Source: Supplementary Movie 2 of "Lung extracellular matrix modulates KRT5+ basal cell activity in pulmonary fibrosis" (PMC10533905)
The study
The authors use human lung tissue, primary cells and matrices laid down by cultured lung fibroblasts to ask how KRT5+ airway basal cells interact with the extracellular matrix in idiopathic pulmonary fibrosis (IPF).

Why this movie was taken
It is part of the cell-tracking experiments in a 3D matrix. Lung fibroblasts from IPF patients made matrix for 21 days and were then removed; primary human KRT5+ basal cells were added and left 2 h to adhere. Whether the cell shown comes from a healthy or an IPF donor is not stated. Two panels, apparently the same field: left, the far-red whole-cell dye CellTracker Deep Red, displayed in orange, with red tracking-software overlays (outline, centre cross, track line); right, transmitted light. Widefield, 10x objective; the methods describe maximum projections of five planes 7 µm apart. One frame every 5 min, printed clock 0:00:00 to 11:55:00 (h:min:s). Scale bar 20 µm.

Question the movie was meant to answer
How does an individual basal cell behave on this matrix over about 12 h, in position and in shape?

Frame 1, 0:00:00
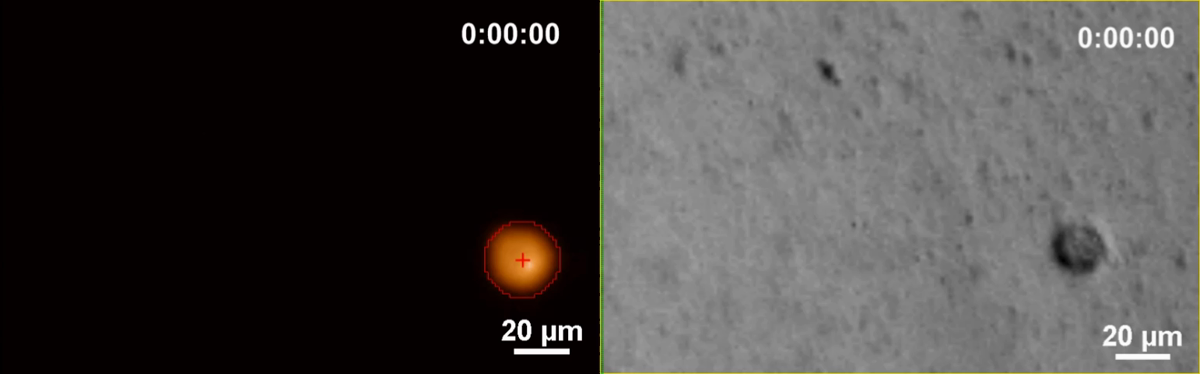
A single human KRT5+ airway basal cell sits on matrix left behind by IPF lung fibroblasts. Basal cells are the stem cells of the airway epithelium: they normally anchor to the basement membrane through integrins and hemidesmosomes, and after injury they spread, migrate and rebuild the lining. In IPF, KRT5+ cells also appear in the remodelled distal lung, where they meet scar matrix, typically rich in fibrillar collagens and fibronectin, instead of their usual laminin-rich substrate. With the fibroblasts removed, the cell can respond to deposited matrix and whatever factors it retains, but not to live fibroblasts. The tracking will show whether it travels, and whether it does so by polarising and extending protrusions.

At present the cell is still unspread and unpolarised, despite 2 h to adhere. CellTracker, which fills the cytoplasm, reports a compact, nearly round body, and transmitted light shows a dark, sharply bounded sphere about 20 µm across, with no clear lamella or tail; a very thin protrusion could escape the 10x widefield view. The cell has probably made only early, weak adhesions, with cortical tension keeping it round, although rounding before division or poor health would look similar. No neighbouring labelled cell is in view, so any movement should begin without cell–cell contact.

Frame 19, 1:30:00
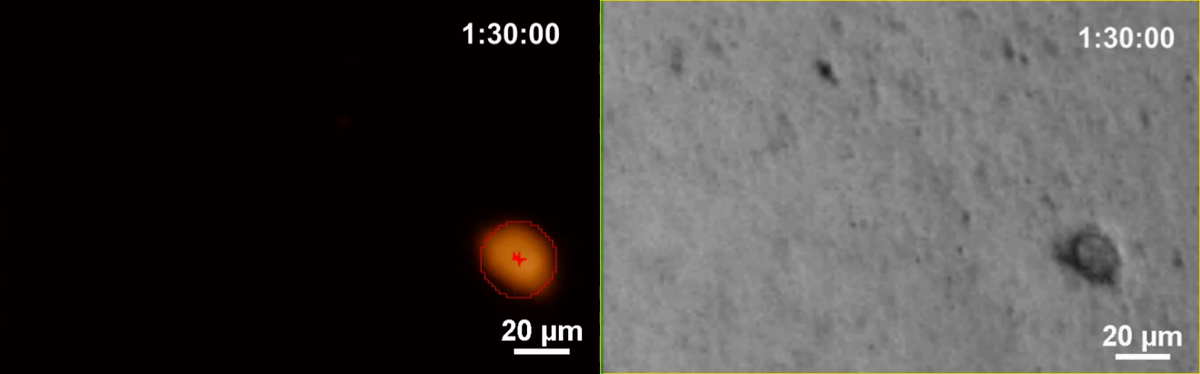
The basal cell has begun to probe the matrix and break its symmetry, but it is not yet migrating forward. By 0:15 it pushes out a short protrusion on the side facing the open matrix, faintly filled with CellTracker and visible in transmitted light. This one does not last: the outline becomes uneven, then is compact again by 1:00. A second protrusion appears on about the same side by 1:15 and is broader at 1:30, when the opposite end is also slightly pointed and the dye-filled body has become oval. Measured against matrix marks, the body edges about 2 µm towards the protruding side by 0:30, then slips back some 8 µm the other way by 1:20. The tracker's tight tangle hides this, because the dye panel drifts relative to the matrix in the transmitted panel.

Such cycles probably reflect actin-driven extensions that retract when integrin adhesions fail to hold against cortical tension, so the loosely held body can slide or be pulled from its other end; blebbing is an alternative at this resolution. The repeated shape changes make a dead or inert cell unlikely, and mitotic rounding now looks less likely too. The dye's dimmer centre could mean slight flattening, but bleaching or focus could do the same.

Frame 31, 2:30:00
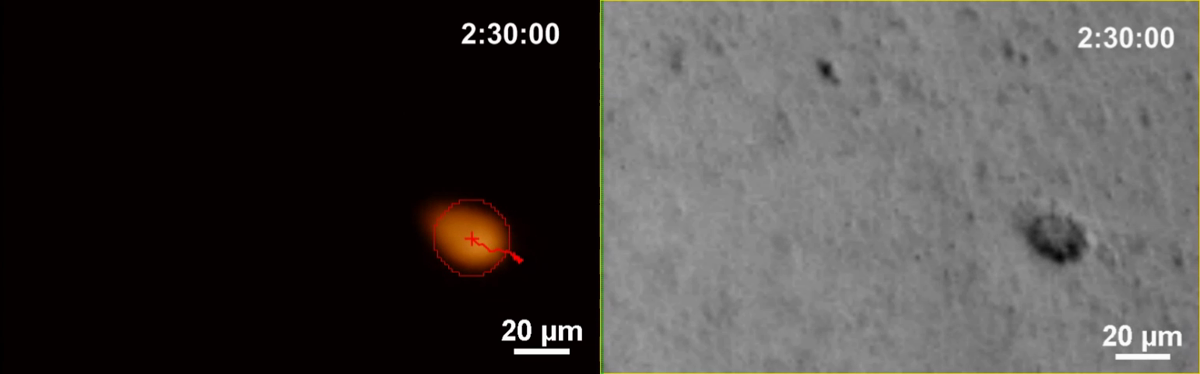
The basal cell has now polarised and started to migrate. The probing protrusion on the side facing open matrix is no longer withdrawn: from 1:50 it persists as a single blunt front, dimly filled with CellTracker and so probably thinner than the body, though defocus could contribute. The body starts to follow from about 1:40 and covers roughly 14 µm by 2:30, at about 17 µm/h once the front is established. Because it first has to regain the ground it lost by sliding back, it is still only 6–9 µm from where it began. These distances are taken against fixed matrix marks, so this is real travel; the tracker line, on the drifting dye panel, is longer. The cell is most elongated around 2:10–2:20; by 2:30 the dark body is more compact behind a faint leading edge, suggesting that the rear has pulled in.

Probably actin polymerisation drives the front, integrin adhesions to the matrix now hold, and myosin II contraction brings the body forward. A front lasting 40 minutes makes simple blebbing less likely. The tracker's unchanging circle omits this front, so it does not report cell shape. With no labelled neighbour in contact, movement began as single-cell migration; what sets its direction cannot be told.

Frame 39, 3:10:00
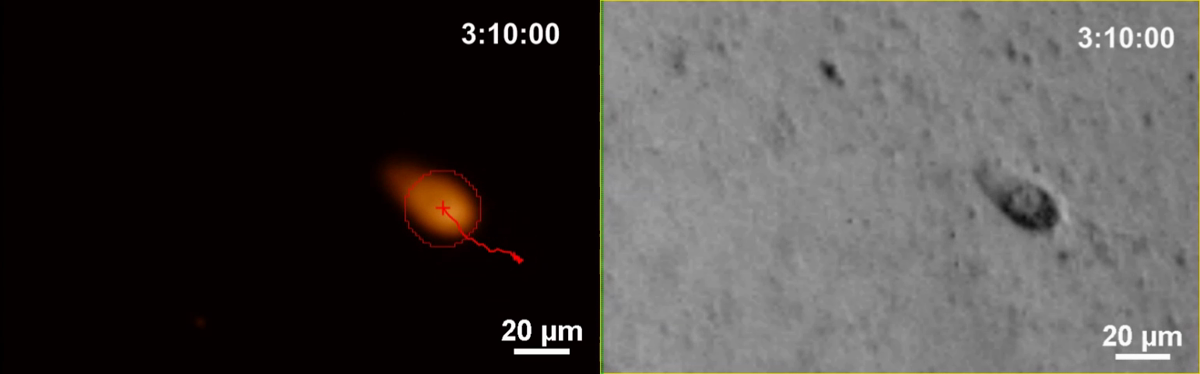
The basal cell keeps the polarity it established earlier and lengthens as it migrates: its front first advances ahead of the body, then the body follows. By 2:55 the faint leading protrusion has grown into a tapered process, giving the cell a teardrop shape. From then to 3:10 the body catches up, while the front becomes broader and denser in both CellTracker and transmitted light, so cytoplasm has probably moved into it. The cell is now about 35 µm long. Its body has moved about 16 µm in 40 min, roughly 24 µm/h and faster than before, along a path that bends modestly; it is some 23 µm from its start.

Leading with a narrow process rather than a wide fan resembles mesenchymal-type migration. The rear stays rounded, with no long tail, so its adhesions probably release easily under myosin contraction. A distinct dark matrix mark lying ahead has crept just under 1 µm towards the cell since about 2:20. This is a small but steady shift, and it may be the first sign that the front is pulling on the matrix. A single front lasting well over an hour suggests stable Rac/Cdc42-type polarity, or guidance by matrix fibres; no aligned fibres are resolved here. No labelled cell touches it.

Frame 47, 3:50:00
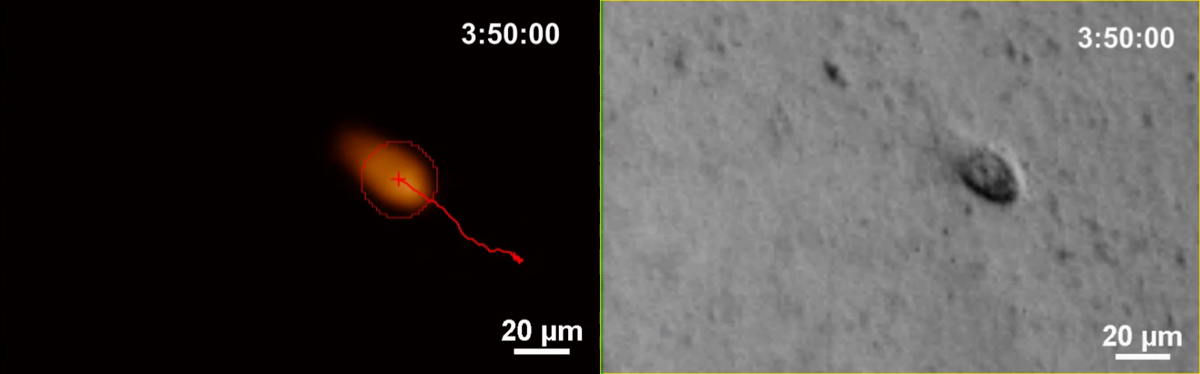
The basal cell keeps migrating on the same front, now about two hours old, and is pulling the matrix ahead of it towards itself. The dark matrix mark in front, still well beyond the visible dye, has moved about 2 µm towards the cell, and neighbouring texture between mark and cell has moved about as far or slightly farther, whereas distant marks have barely moved. The front has therefore probably gripped the matrix and passes actomyosin tension into it over tens of micrometres.

The body covers about 19 µm in 40 min, against about 16 µm over the previous 40, leaving it roughly 40 µm from its start. Advance is uneven: the cell is slowest around 3:25–3:35, when CellTracker shows it slightly more drawn out, then its body moves nearly 10 µm by 3:50. By then transmitted light shows a shorter oval body behind a barely visible front that still holds dim dye, so the front is probably thin and flattened. This repeats the earlier stretch-and-catch-up, probably reflecting tension that builds against front adhesions until rear adhesions yield. The rounded rear leaves no visible tail, consistent with easy release. The nearly straight path and lack of a competing front show strong directional persistence, but cannot separate intrinsic polarity from guidance by unresolved matrix fibres, including fibres the cell itself has drawn taut.

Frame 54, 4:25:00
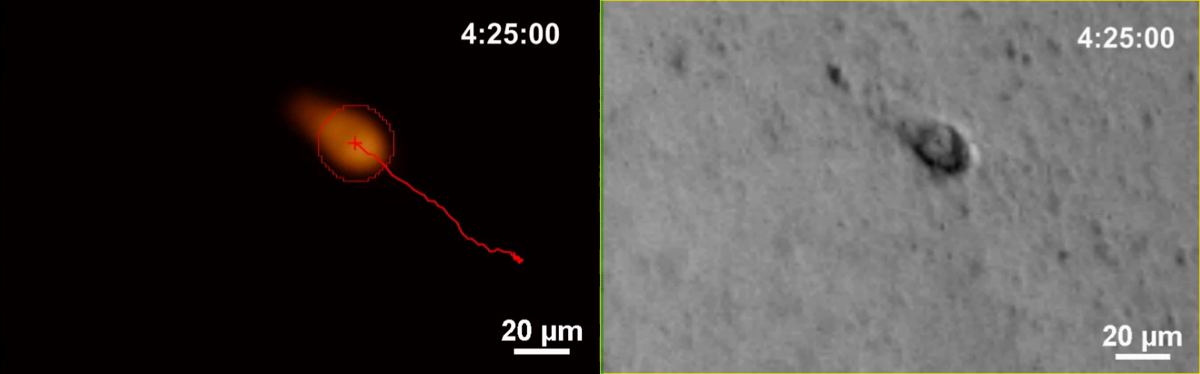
The basal cell continues to migrate along the same axis, and its pull on the matrix ahead keeps growing. Its body travels about 21 µm in 35 min, roughly 36 µm/h and the fastest stretch so far, leaving it about 60 µm from its start. It does not pause outright: progress slows only modestly between 4:00 and 4:10, when the body is drawn out and its rear is pointed. By 4:20–4:25 the rear has rounded up while the front stays extended, as expected if trailing adhesions let go and actomyosin pulls the cell body in.

The leading process, still faint with CellTracker, becomes easier to see in transmitted light from 4:10, as a narrow, textured extension ahead of the body. It points towards the dark matrix mark, with faint material between them. The mark is not fixed: it has been drawn about 3 µm towards the cell, along the line of the process, while distant marks have moved little. Matrix displacement converging on the front makes chance alignment unlikely. The process probably grips the matrix and puts it under tension, though no contact with the mark itself is resolved. The single front, now over two and a half hours old, still has no rival.

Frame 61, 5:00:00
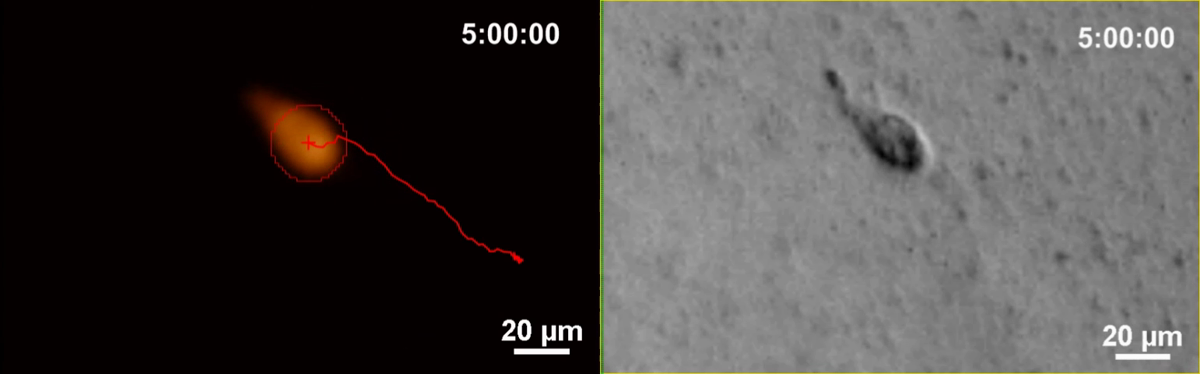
The basal cell reaches the peak of its pull on the matrix, and then part of that tension is released. The dark matrix mark ahead is drawn from about 3 µm to nearly 6 µm towards the cell by 4:45–4:50, then springs back to less than 4 µm by 5:00. The body advances steadily until 4:35, bends its path gently, and is slowest at 4:45–4:55, just when the matrix is stretched most; it then moves forward again. Net travel is about 16 µm in 35 min, a little slower than before, leaving it roughly 75 µm from its start.

The CellTracker-filled process narrows and points at the mark. By 5:00 transmitted light shows an almost continuous thin process from body to mark, although visible dye stops short of it. The front has probably attached to the mark or a strand leading to it; the contact itself is unresolved.

The rear becomes pointed, with a faint dye fringe around 4:40–4:55, then rounds by 5:00 as the mark recoils. The cell was therefore probably held taut between front and rear grips, and freeing the rear eased the tension. In synthetic fibre matrices too, contractile cells stretch fibres and then trigger recoil when adhesions fail (PMC6414652).

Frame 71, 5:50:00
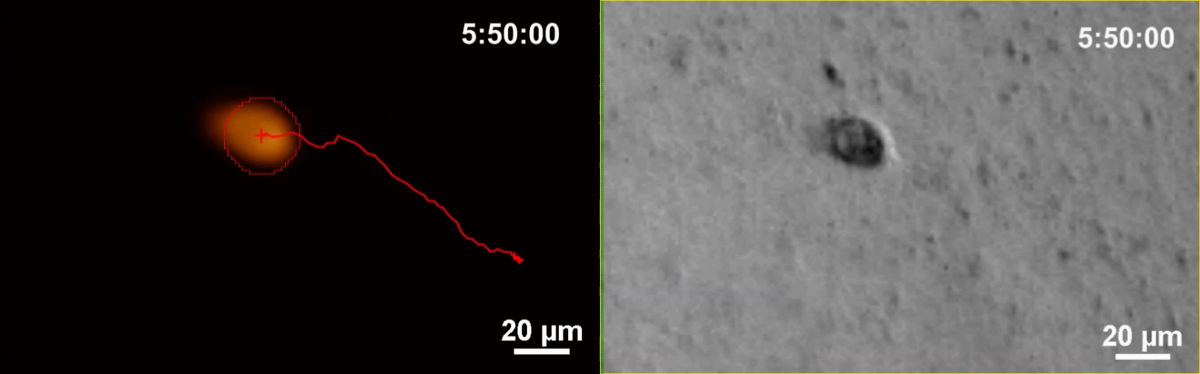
The basal cell gives up its narrow leading process, lets the matrix relax, and steers onto a new heading without losing polarity. Until 5:10 its body still advances along the process towards the dark matrix mark, about 5 µm in 10 min. The CellTracker-filled process then shortens and is gone by about 5:25. As it goes, the mark slides back from about 3.7 to 2 µm of displacement and stands separate from the cell. The cell nearly stalls at 5:25–5:40 while it changes fronts. By 5:35 a broader, blunt front faces about 40° away from the old process, and the body follows it. Net travel is about 16 µm in 50 min, roughly 20 µm/h and slower than before, leaving the cell about 90 µm from its start.

The process probably detached, or was reabsorbed as the body caught up, while actin protrusion shifted to an adjacent part of the front. The mark's return as the process disappears supports a real but temporary mechanical link with largely elastic matrix, and the mark is not a destination. The rear draws out with faint dye at 5:40, then rounds by 5:50, so stretch and release continue under the new front. What prompted the turn is unresolved.

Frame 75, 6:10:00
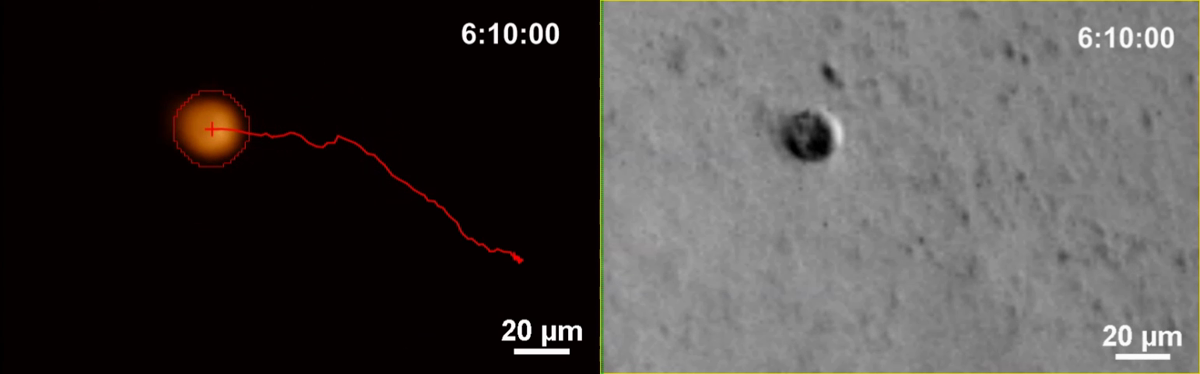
The basal cell makes its fastest run so far while pulling itself into a compact, nearly round body. Over 20 min it covers about 16–17 µm, roughly 50 µm/h, in fairly even steps along the heading it took after its turn, and ends about 106 µm from its start.

The blunt CellTracker-filled front shrinks to a faint fringe. The rear travels further than the leading edge, so much of the run is body catch-up, but the leading edge also advances about 10 µm, so the cell is still gaining ground. A faint shadow ahead of the sphere in transmitted light may be a thin remaining lamella.

Actomyosin contraction has probably drawn the body forward over weakened rear adhesions, making the cell taller, which fits the denser dye and brighter trailing rim. Moving fast while round could also mean a shift towards low-adhesion, amoeboid-like migration. Rounding before division is possible too, though cells usually slow down for it.

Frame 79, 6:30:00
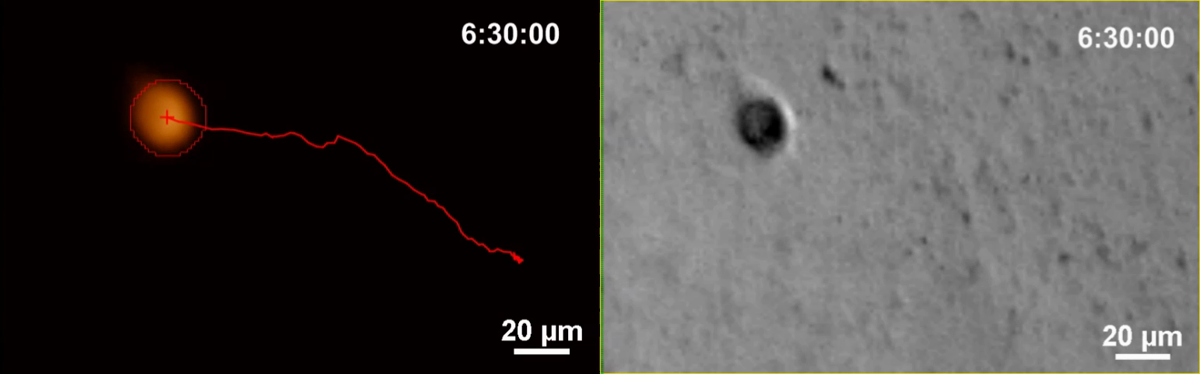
The basal cell keeps up its fast run and begins to rebuild a front, again to one side of its path. It covers about 18 µm in 20 min, slightly faster than the previous run at roughly 54 µm/h, without a clear pause. It is now about 125 µm from its start. From 6:20 a faint CellTracker fringe gathers on the forward flank, and by 6:30 it extends beyond the body. Transmitted light shows a pale extension on the same side, and the rounded body becomes oval, lengthening roughly towards it.

Sustained speed and renewed protrusion make rounding before division less likely. The compact phase was probably a brief contraction between protrusions, although low-adhesion migration remains possible while the front is so small. Actin assembly has probably resumed beside the old front, as in the earlier turn. The path bends only slightly towards the extension, so whether it grips the matrix and steers the cell is not yet clear.

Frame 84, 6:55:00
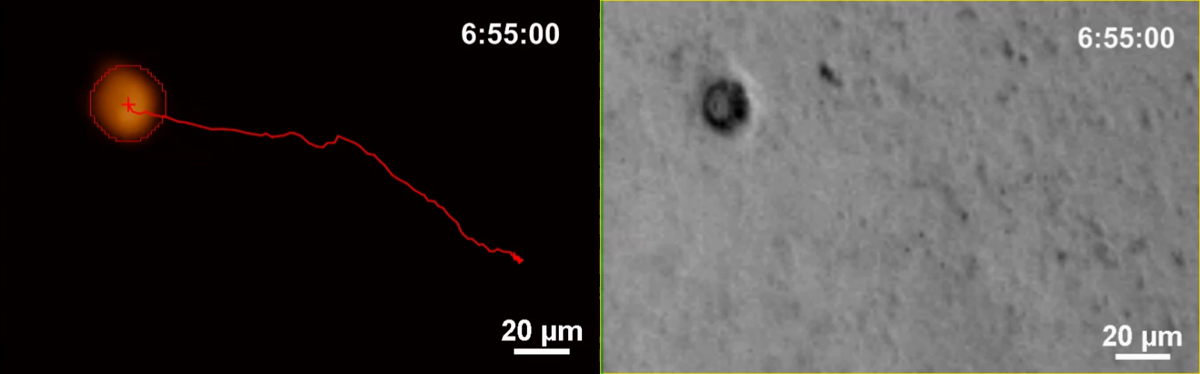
The basal cell slows, stretches along its new side protrusion and is drawn towards it, so this front now appears to be steering. Net travel is about 15 µm in 25 min, roughly 36 µm/h; steps fall from about 4 µm at first to 2–3 µm at 6:40–6:50, leaving the cell about 139 µm from its start.

From 6:35 to 6:50 the body is oval along the protrusion's axis, oblique to its path. CellTracker shows a faint fringe at the protruding end and a weaker one at the opposite end by 6:45–6:50. The path starts to bend towards the protrusion from about 6:45. By 6:55 the trailing fringe has gone, the body is rounder, and the cell speeds up again.

Probably the front gripped the matrix, resistance at the rear slowed the cell, and actomyosin contraction then freed the rear. This return of stretch and release weakens the low-adhesion explanation for the fast run. A few steps are little evidence for a lasting turn, and the front fringe has also shortened, so it may be retracting or being caught up.

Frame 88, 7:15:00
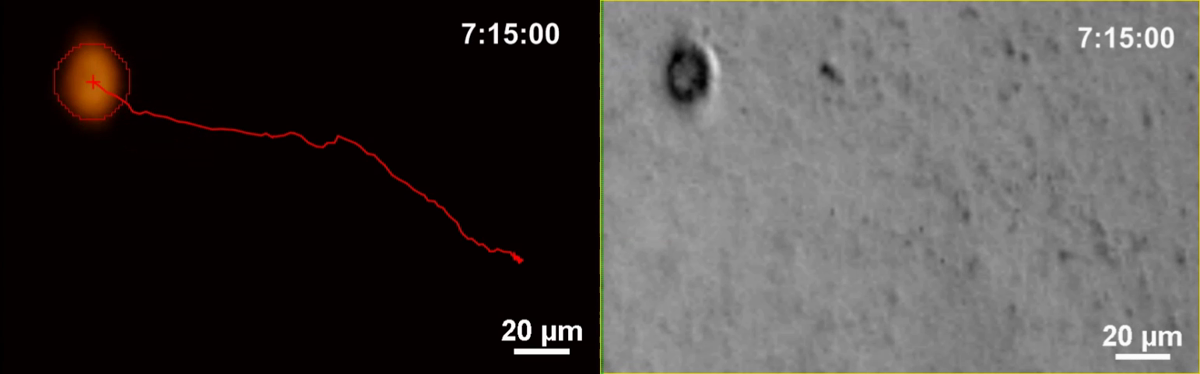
The basal cell commits to its turn, then slows slightly and stretches again. From 6:55 it follows a nearly straight course about 20–25° off its earlier fast run, on the side where the new protrusion formed, so the bend is maintained. Net travel is about 17 µm in 20 min, roughly 53 µm/h, but steps shrink from about 5 µm to about 3.5 µm. It is now about 156 µm from its start.

The body is nearly round at 7:00 and clearly oval by 7:10–7:15. CellTracker shows faint fringes at both ends of the long axis, and transmitted light shows a small, hazy extension at the leading end around 7:05–7:10. The front seen shortening at 6:55 was therefore probably caught up and then renewed, rather than lost.

Slowing while lengthening repeats 6:35–6:50 and fits adhesions holding both ends while tension builds. The long axis points still further to the turning side than the path does, so another bend is possible, but the body has not yet followed it.

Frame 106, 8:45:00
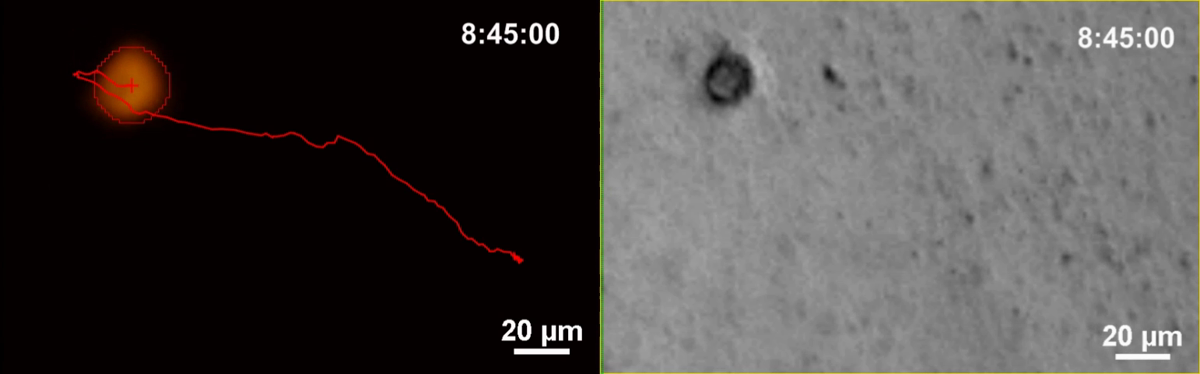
The basal cell stalls and then reverses, the first sustained break in its directional persistence. Its body advances only about 7 µm more, stopping around 7:30–7:45, some 163 µm from its start. By 8:00 it has begun to back up, and it retreats about 20 µm in an hour while fixed matrix marks stay put. The turn described at 7:15 was therefore less committed than it seemed.

During the stall the cell rounds slightly. It becomes oval again at 8:00–8:15, with faint CellTracker fringes at both ends oblique to its travel, then compacts as it retreats. Probably the old front lost its grip or its Rac-driven actin assembly, and the opposite side took over, with myosin contraction shifting to the new rear. A small trailing irregularity at 8:30 fits a late-releasing adhesion.

The return path begins close to the outward one and is within 10 µm of it at 8:45, so local matrix may guide it. No contact is visible, though the crop edge is near enough to hide a neighbour's thin process.

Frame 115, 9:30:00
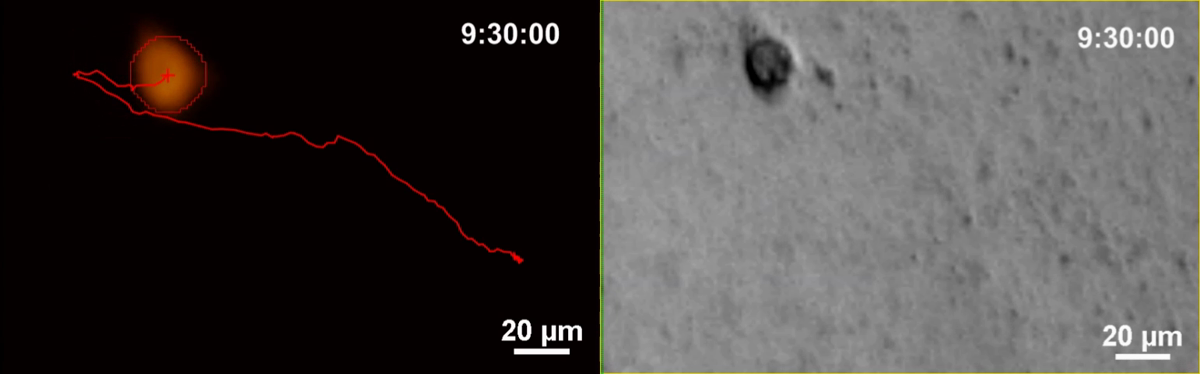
The basal cell keeps retreating, but in fits and starts, and then begins to reorient again. Its body barely advances until 9:00, when it is oval with a faint CellTracker fringe at the trailing end. It then moves about 6 µm by 9:10 as it rounds and the fringe fades. This is the familiar stretch and release, now run in the reversed direction, so adhesion and contractility probably still work under the new polarity.

From 9:15 the cell slows and bends to one side. By 9:30 it is oval across its recent path, with dim dye reaching out on the turning side, probably a new flank protrusion. Net travel is about 15–16 µm in 45 min.

The path now lies some 23 µm from the outward track, weakening the earlier idea that matrix guides it back. The nearby dark mark, the same one the cell pulled on around 4:50, shifts about 1.5 µm towards the cell by 9:25 and starts to slip back by 9:30, while distant marks hold still. The cell may be pulling on matrix there again, more weakly and briefly, but no connecting process is resolved.

